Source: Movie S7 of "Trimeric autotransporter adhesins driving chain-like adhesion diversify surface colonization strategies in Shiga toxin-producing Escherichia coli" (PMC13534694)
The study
The authors film Shiga toxin-producing Escherichia coli (STEC) that grow as chains of connected cells and carry the surface adhesin EibG, and test how these chains behave on surfaces and under fluid flow.

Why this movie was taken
It is the high-speed part of the flow-chamber experiments. The strain is probably JNEC-KY208Δstx1 (O91:H14 group, Shiga toxin gene deleted), as in the other flow experiments. Bacteria sit on glass at room temperature in LB medium with 0.5% methylcellulose, which raises viscosity; near-surface flow is 2.2 mm/s, driven by a syringe pump and, in the paper's schematic, coming from the right. Phase contrast, no fluorescent marker: cells are dark with bright halos. There is a wide view (scale bar 5 µm) and an enlarged view (scale bar 1 µm). The purple arrowhead marks a position along the chain. The clock appears to be in seconds, probably 0.005 s per frame, and may restart for the enlarged view.

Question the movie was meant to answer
How do the cells of a chain, and the contacts between neighbouring cells, behave under flow on a millisecond timescale?

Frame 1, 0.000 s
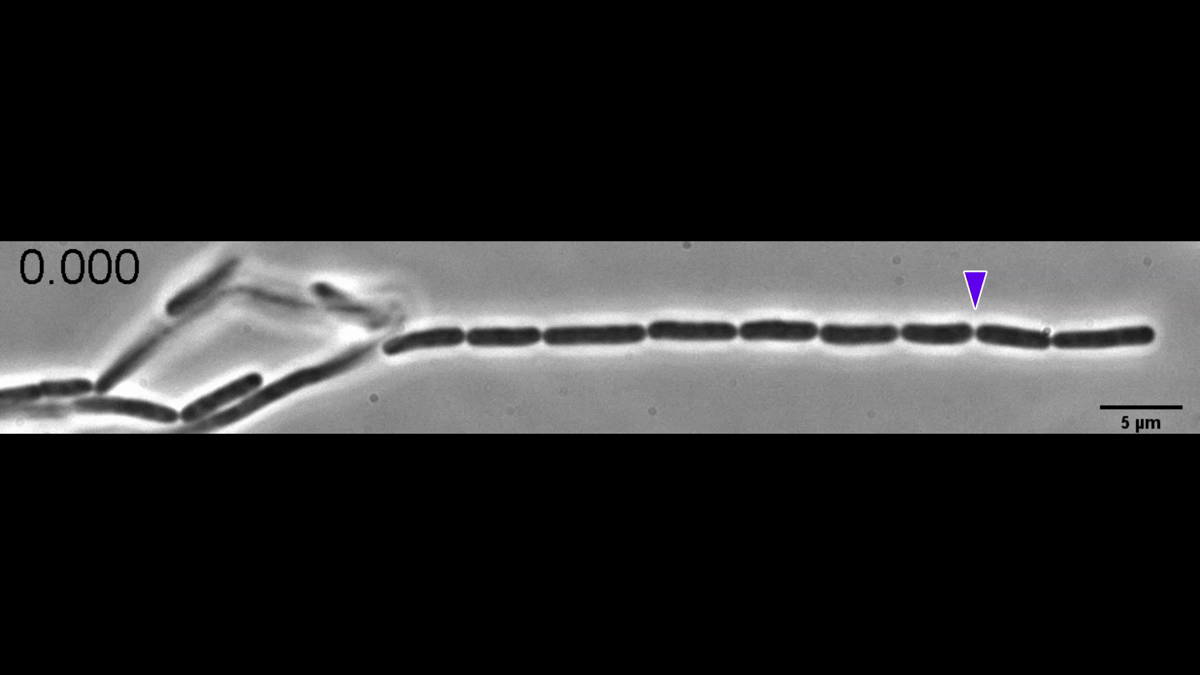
The system is a chain of STEC rods joined pole to pole, lying in flow on glass. *E. coli* daughters normally separate once the septum splits and the new poles form. Here the cells stay linked, probably as successive daughters held by EibG, a trimeric autotransporter adhesin of the outer membrane. In other work EibG binds immunoglobulins, gathers at the poles where cells touch, and joins cells by binding EibG on the neighbour (PMC12511318). Each rod is stiffened by its peptidoglycan wall and turgor, so any flexibility should lie mainly at the junctions. Flow drags on every cell, and the junctions must pass that load along to wherever the chain is anchored; the experiment asks whether they hold, bend or slip within milliseconds.

Nine cells, each about 4.5–6 µm long, now form a nearly straight file with narrow gaps between rounded poles, and the arrowhead marks the contact between the second and third cells from the free end. Small changes in angle between neighbours suggest the joints can bend. The file is sharply focused along its length, so it lies close to the glass, whereas several cells in the tangle beside its other end are blurred and probably lift into the fluid. If flow comes from the free-end side, the file lies along it, but one frame cannot show which cells are anchored, whether file and tangle are linked, or whether the joints are under tension.

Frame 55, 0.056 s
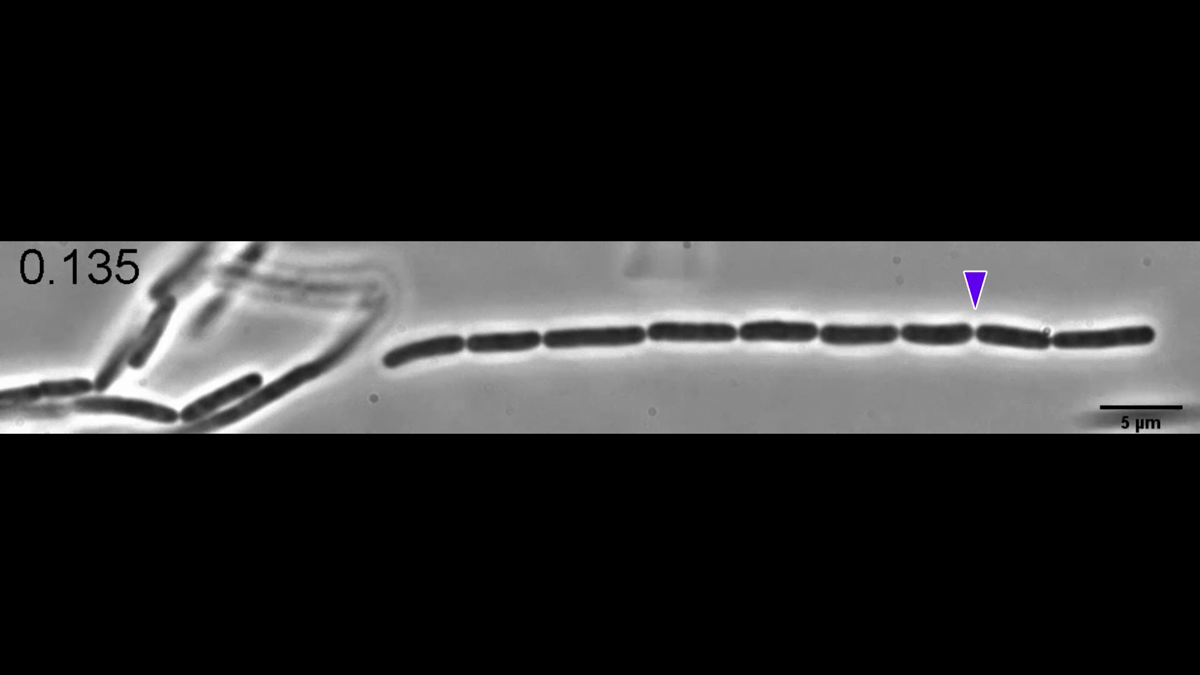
The file holds against the flow at its upstream end while the rest bends at its joints. By 0.045 s on the movie clock its downstream end pole has swung sideways by about 0.6 µm, and by 0.090 s by nearly 0.8 µm, after which the swing stops. The movement shrinks from cell to cell: by 0.135 s it is about 0.3 µm in the eighth cell from the free end and 0.1 µm in the seventh, and nothing is measurable at the arrowhead joint or in the two cells upstream of it. The cells toward the tangle are therefore at most loosely held to the glass, while those upstream are probably the anchor or near it. The rods keep their shape, which points to flexible junctions. The neighbouring arm of the tangle moves the other way, opening a gap of about 2 µm. The fast, slowing swing looks like a bent filament relaxing in viscous fluid, perhaps after losing a contact with that arm, but no link is seen to break.

A drifting cell tumbles downstream, confirming flow from the arrowhead side, reaches the tangle by 0.045 s and stays alongside it. Adhesion, possibly through EibG, or slow fluid inside the loop could hold it. The loop shifts downstream, probably under drag.

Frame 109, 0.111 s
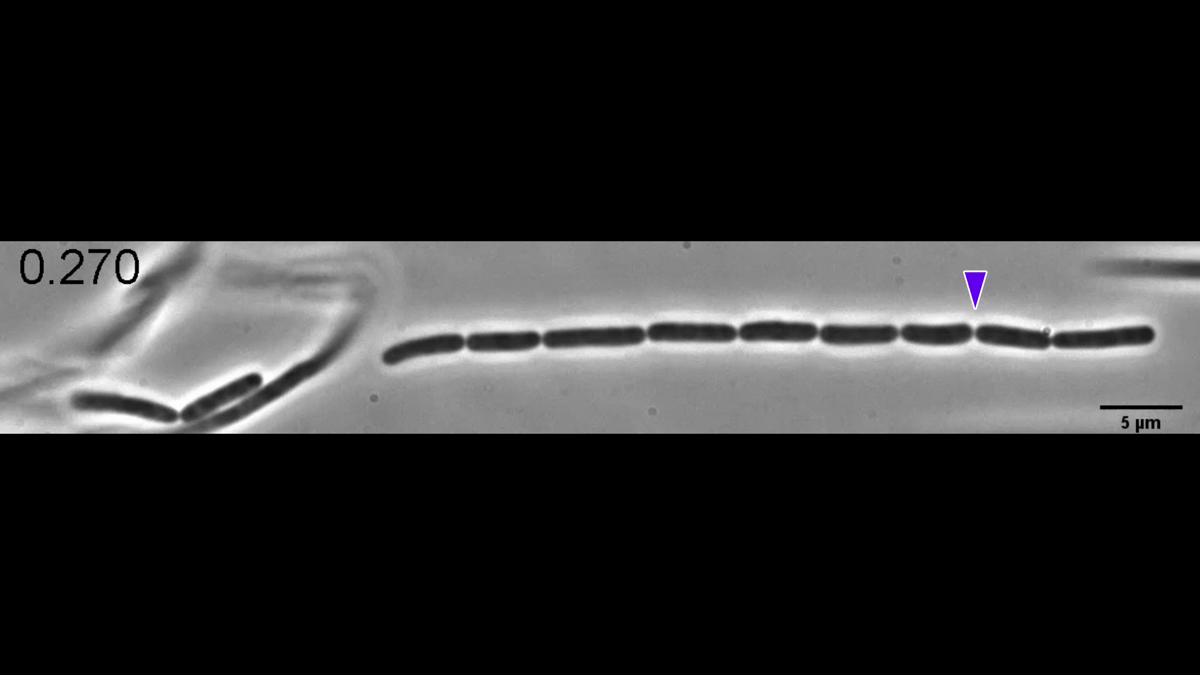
The flow now tears loose part of the tangle, while the nine-cell file holds. The foot of the loop's downstream arm keeps its place until about 0.225 s on the movie clock, creeps sideways by roughly 0.35 µm up to 0.265 s, and then lets go: at 0.270 s the arm and the cells beyond its foot are blurred and moving downstream. Slow slip followed by a jump within 5 ms suggests that a contact to the glass or to other cells yielded gradually and then failed as its remaining links took the load. Drag probably drove it; a drifting cell that travels along the loop from 0.230 s and reaches the downstream arm by 0.255 s may have added a knock. Whether a true cell-to-cell junction broke is unclear, because overlapping cells hide the links. Nearby cells and the base of the upstream arm stay put, so anchorage differs from cell to cell.

The file's upstream cells and the arrowhead joint do not measurably move, even as drifting cells sweep past. The downstream cells keep their tilt, with the end pole easing back by only about 0.2 µm, so that end has settled into a new, nearly steady posture.

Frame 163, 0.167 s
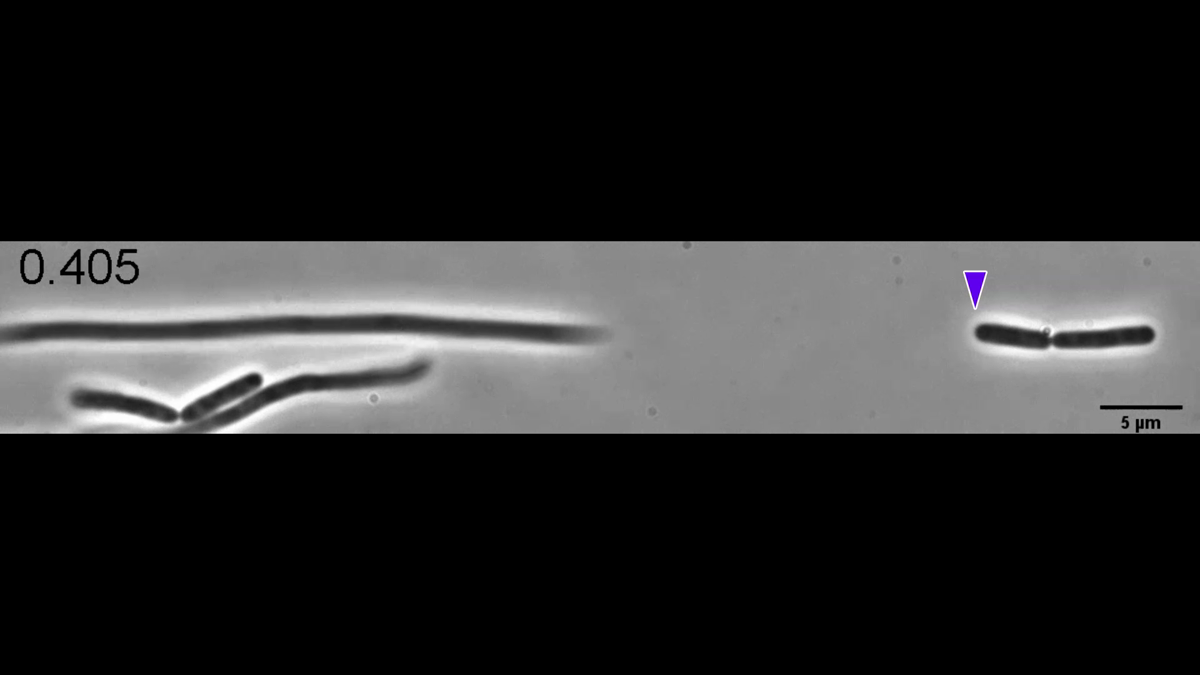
The loop breaks first, and then the file parts at the arrowhead joint. The cells freed from the tangle drag the loop's upstream arm over until 0.275 s on the movie clock. At 0.280 s one exposure shows the arm both bent and straight, so its link to the departing strand, hidden by blur, gave way then. The arm springs straight upstream against the flow, probably releasing stored bending. At 0.285–0.290 s its tip overlies the file's end cell, which then swings away by about 1.8 µm by 0.355 s, probably pushed aside. This bend fades out before it reaches the arrowhead joint.

From about 0.350 s the seven cells downstream of that joint slide along the file together, by about 0.1 µm by 0.375 s. Only this joint opens; the other six keep their spacing, and the two upstream cells stay fixed as a firm anchor. At 0.380 s the piece departs, and by 0.405 s it has moved about 22 µm, roughly 1 mm/s, still as long as seven linked cells. The joint therefore yielded slowly for some 25 ms and then failed within a few milliseconds. Drag from the seven cells probably overloaded its adhesive links, possibly EibG, although weak glass contacts may have slipped first.

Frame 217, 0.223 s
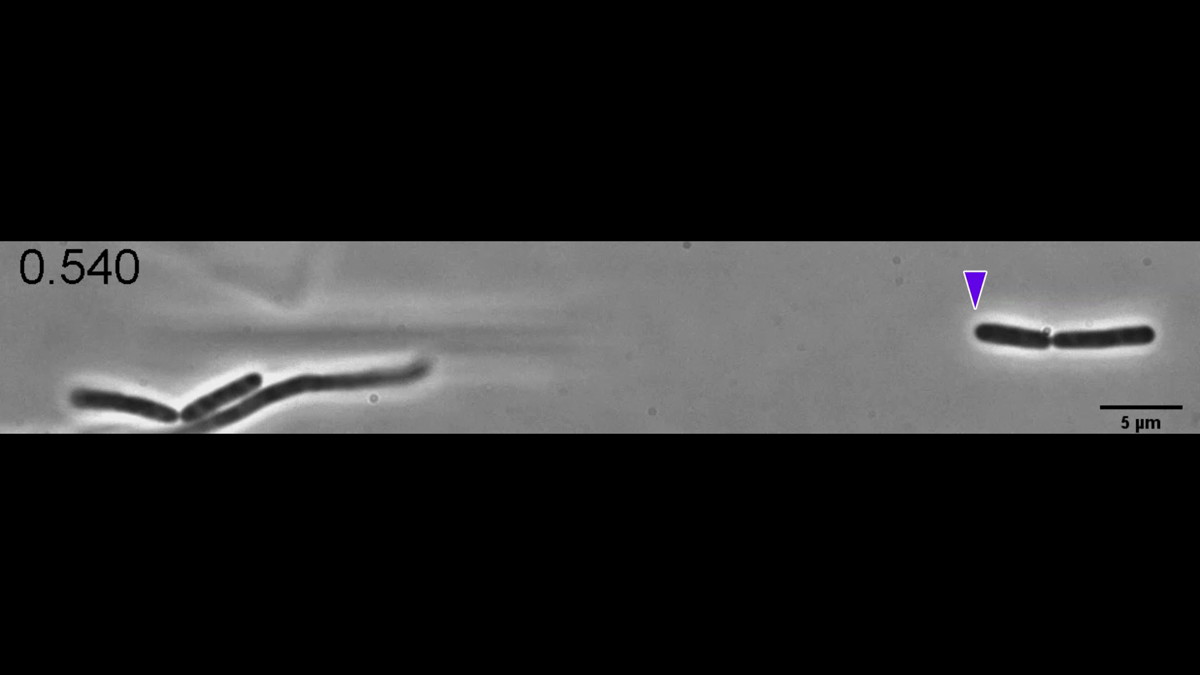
The freed piece leaves as one straight unit, while the two anchored cells stay put. Its trailing end moves another 21 µm by 0.425 s on the movie clock, again about 1 mm/s, and it is out of view by 0.440 s. Working back at that steady speed puts the release near 0.38 s, after the joint's slow opening. Viscous drag dominates at this scale, so a released chain should reach drift speed almost at once. Moving below the stated 2.2 mm/s, and below the roughly 1.7 mm/s of blurred cells drifting past, suggests that it slid close to the glass, where fluid is slower.

The stump's new pole and the joint between its two cells do not measurably move through 0.540 s. Without seven cells pulling, that joint probably carries much less load. The tangle's remaining arm keeps its curved posture, so it too has settled. Blurred passing cells, some bent like hinged pairs, drift by without attaching. One group passes along the stump at 0.440 s and another cell crosses its upstream end at 0.450 s, and the stump holds.

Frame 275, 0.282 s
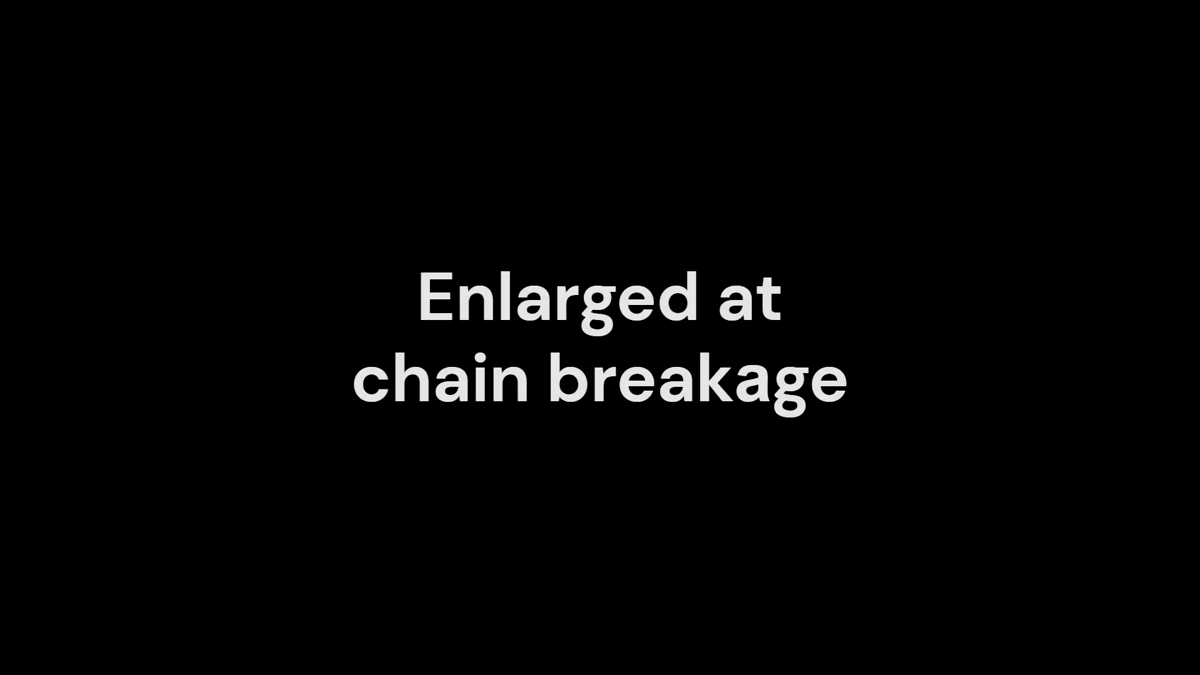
The two-cell stump stays fixed through the last wide-view image at 0.570 s on the movie clock, about 190 ms after the break. Neither its new pole nor its remaining joint measurably moves, so losing seven cells did not start a slow peel of the anchor on this timescale. The tangle's remaining arm also keeps its curve, and the blurred cells passing at 0.540 s have gone without attaching.

No cells are visible after that: a title announces an enlarged view "at chain breakage", so the authors too read the event as a break in the chain. The enlarged view probably replays the same event rather than following the stump further. It can test, at finer scale, how the failing contact opens: whether it stretches or hinges during its slow 0.1 µm opening, whether the anchored pole gives at all, and how abruptly it finally lets go.

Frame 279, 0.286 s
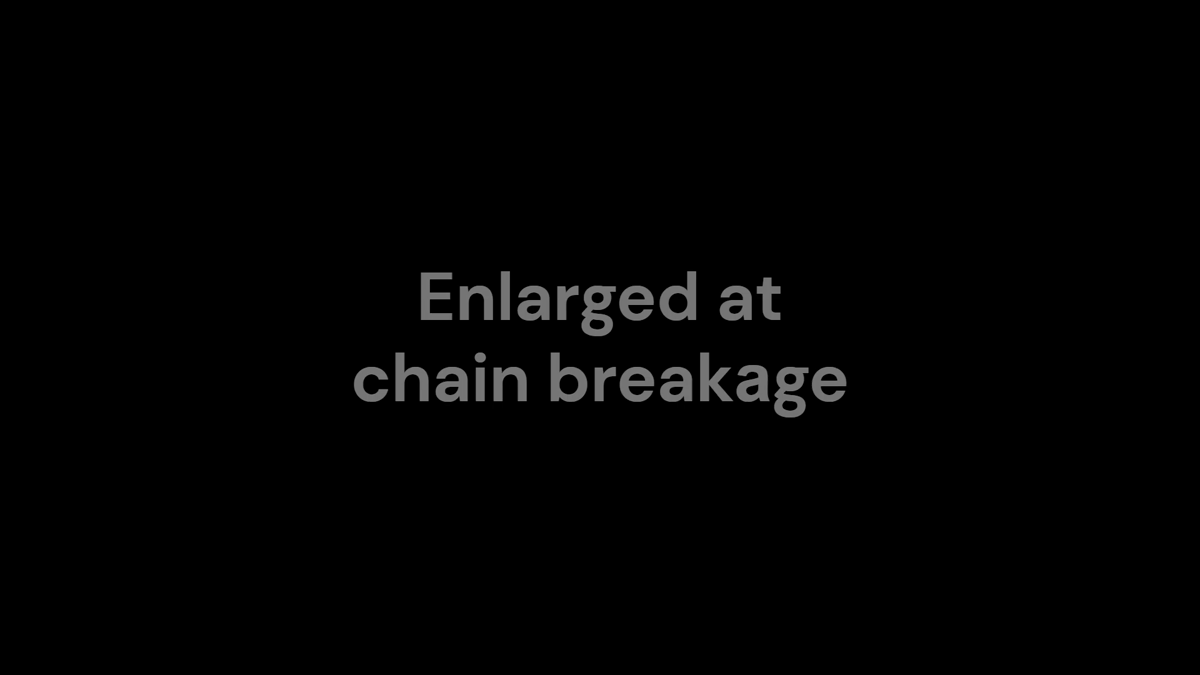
No bacteria are visible in this interval: the title is only fading out ahead of the enlarged view, so it adds nothing about the chain, its anchor or the failed contact. The last observed state still stands, with the two-cell stump fixed to the glass and the seven-cell piece gone downstream. The wide view showed the joint opening by about 0.1 µm before it parted; what stretched or slipped during that time, and whether EibG links gave way or some other connection between the poles did, remains open.

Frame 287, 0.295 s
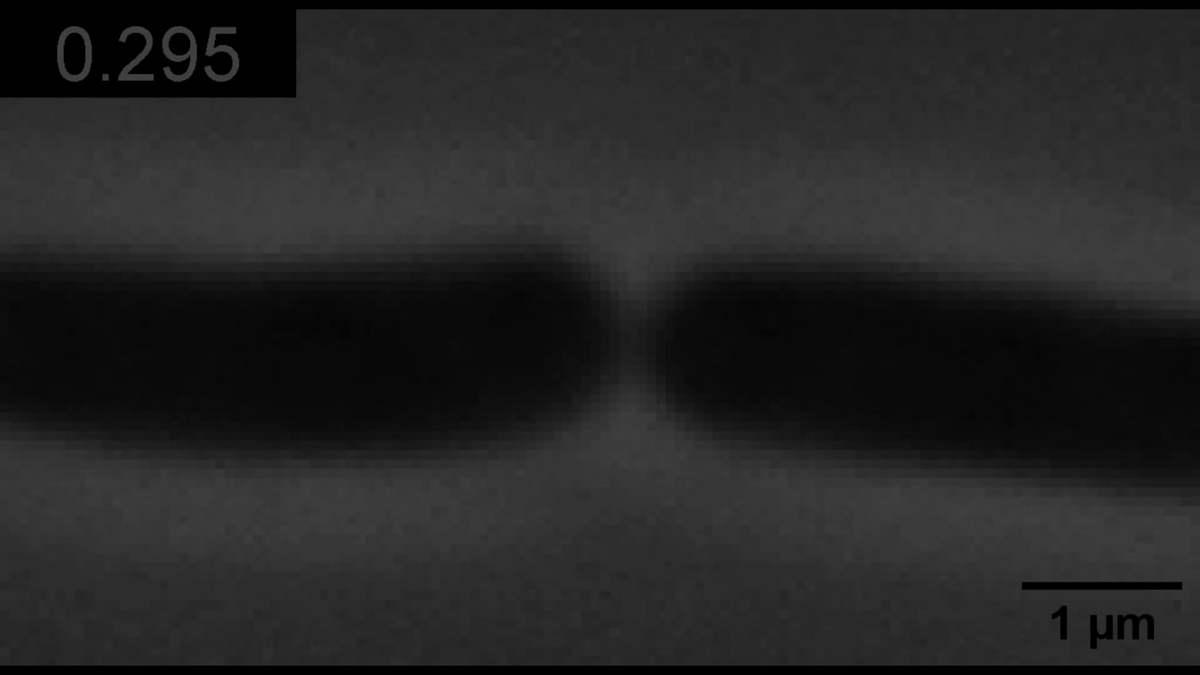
The failing contact is still intact here: the enlarged view returns to 0.295 s on the movie clock, about 55 ms before the wide view's first measurable opening near 0.350 s, so it almost certainly replays the arrowhead joint, as expected. The anchored cell should be on the upstream side, with the first of the seven lost cells downstream.

The two cells meet only at the tips of their rounded poles. That fits daughters that have finished division and are held by surface links, rather than cells still sharing a septum. Their long axes differ by roughly 6–7°, so the joint is slightly bent. A small contact would let it hinge, but would also concentrate the downstream cells' drag on few links.

The apparent gap at its narrowest is about 0.2 µm, near the optical limit. The poles may therefore touch or be bridged by EibG, which probably reaches only tens of nanometres, and the faint darkening between them may be blur. One image cannot show whether the contact is already stretching.

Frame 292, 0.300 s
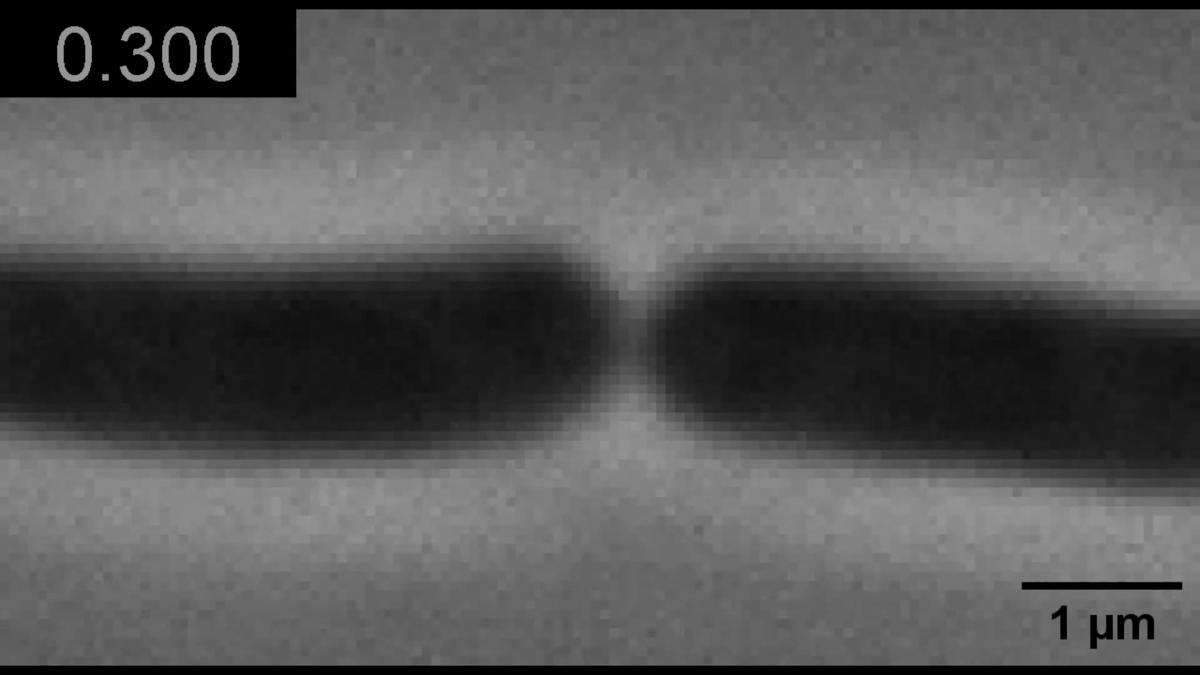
The joint still holds, and neither cell measurably moves between 0.295 and 0.300 s on the movie clock; the brightening is only the view fading in. The gap between the pole tips and the slight bend stay the same to within about 0.1 µm, so the contact is neither visibly stretching nor hinging about 50 ms before the wide view's first measurable opening. In the wide view the file's far end is swinging sideways at this moment, so that bend is taken up by other joints before it reaches this one.

Once free, the downstream piece drifted at about 1 mm/s, which would carry it some 5 µm in this time. Something is therefore holding it against the flow: the links at this joint, weak contacts between its cells and the glass, or both. The small bend persists, so the joint is not being visibly pulled straight, but rods stuck to the glass could keep that angle even under tension. Changes in EibG links over tens of nanometres would not be visible here.

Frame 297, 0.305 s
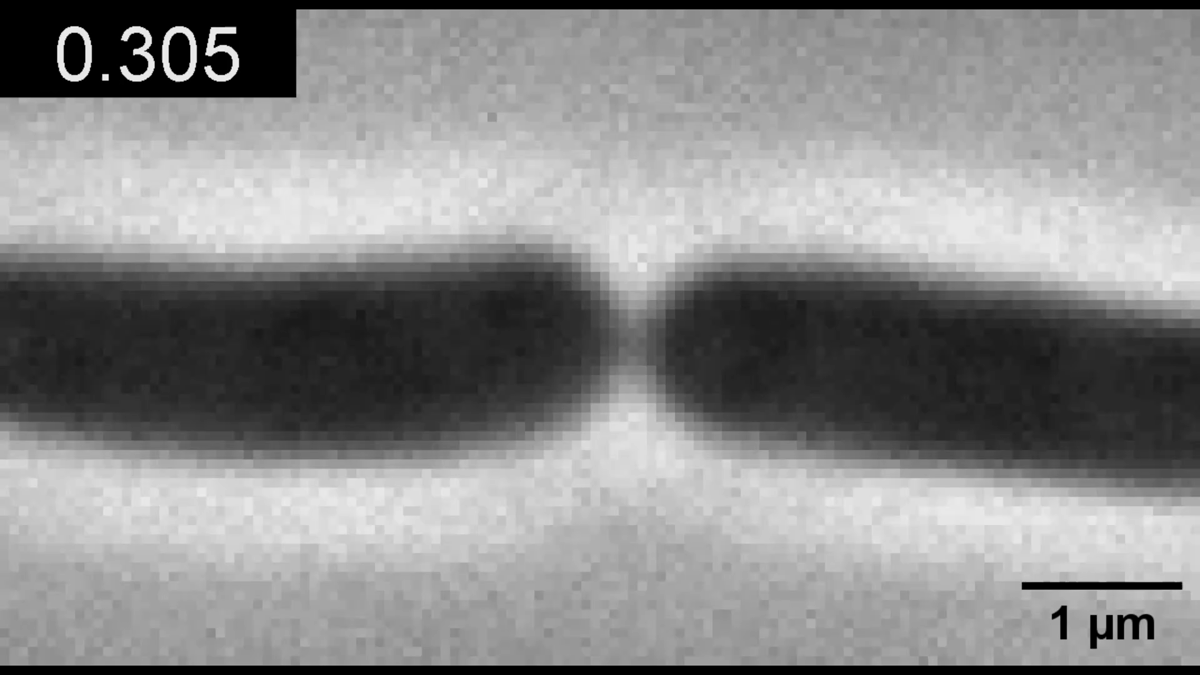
The joint goes on holding through 0.305 s on the movie clock, about 45 ms before the wide view's first measurable opening. Neither cell measurably shifts or turns, the poles keep the same narrow gap, and the overall brightening is still the view fading in. With the previous step, this gives 10 ms of stillness in fluid that carried the freed piece at about 1 mm/s, or roughly 10 µm over that time. Drag is therefore still balanced by the pole-to-pole links, by contacts with the glass, or by both.

The downstream cell is slightly curved along its length and keeps that curve unchanged. It is probably the rod's own shape, since a turgid, peptidoglycan-walled cell is hard to bend, though a fixed load could also hold it. So far the contact shows no visible creep or rocking, but individual EibG links could be detaching and rebinding below optical resolution.

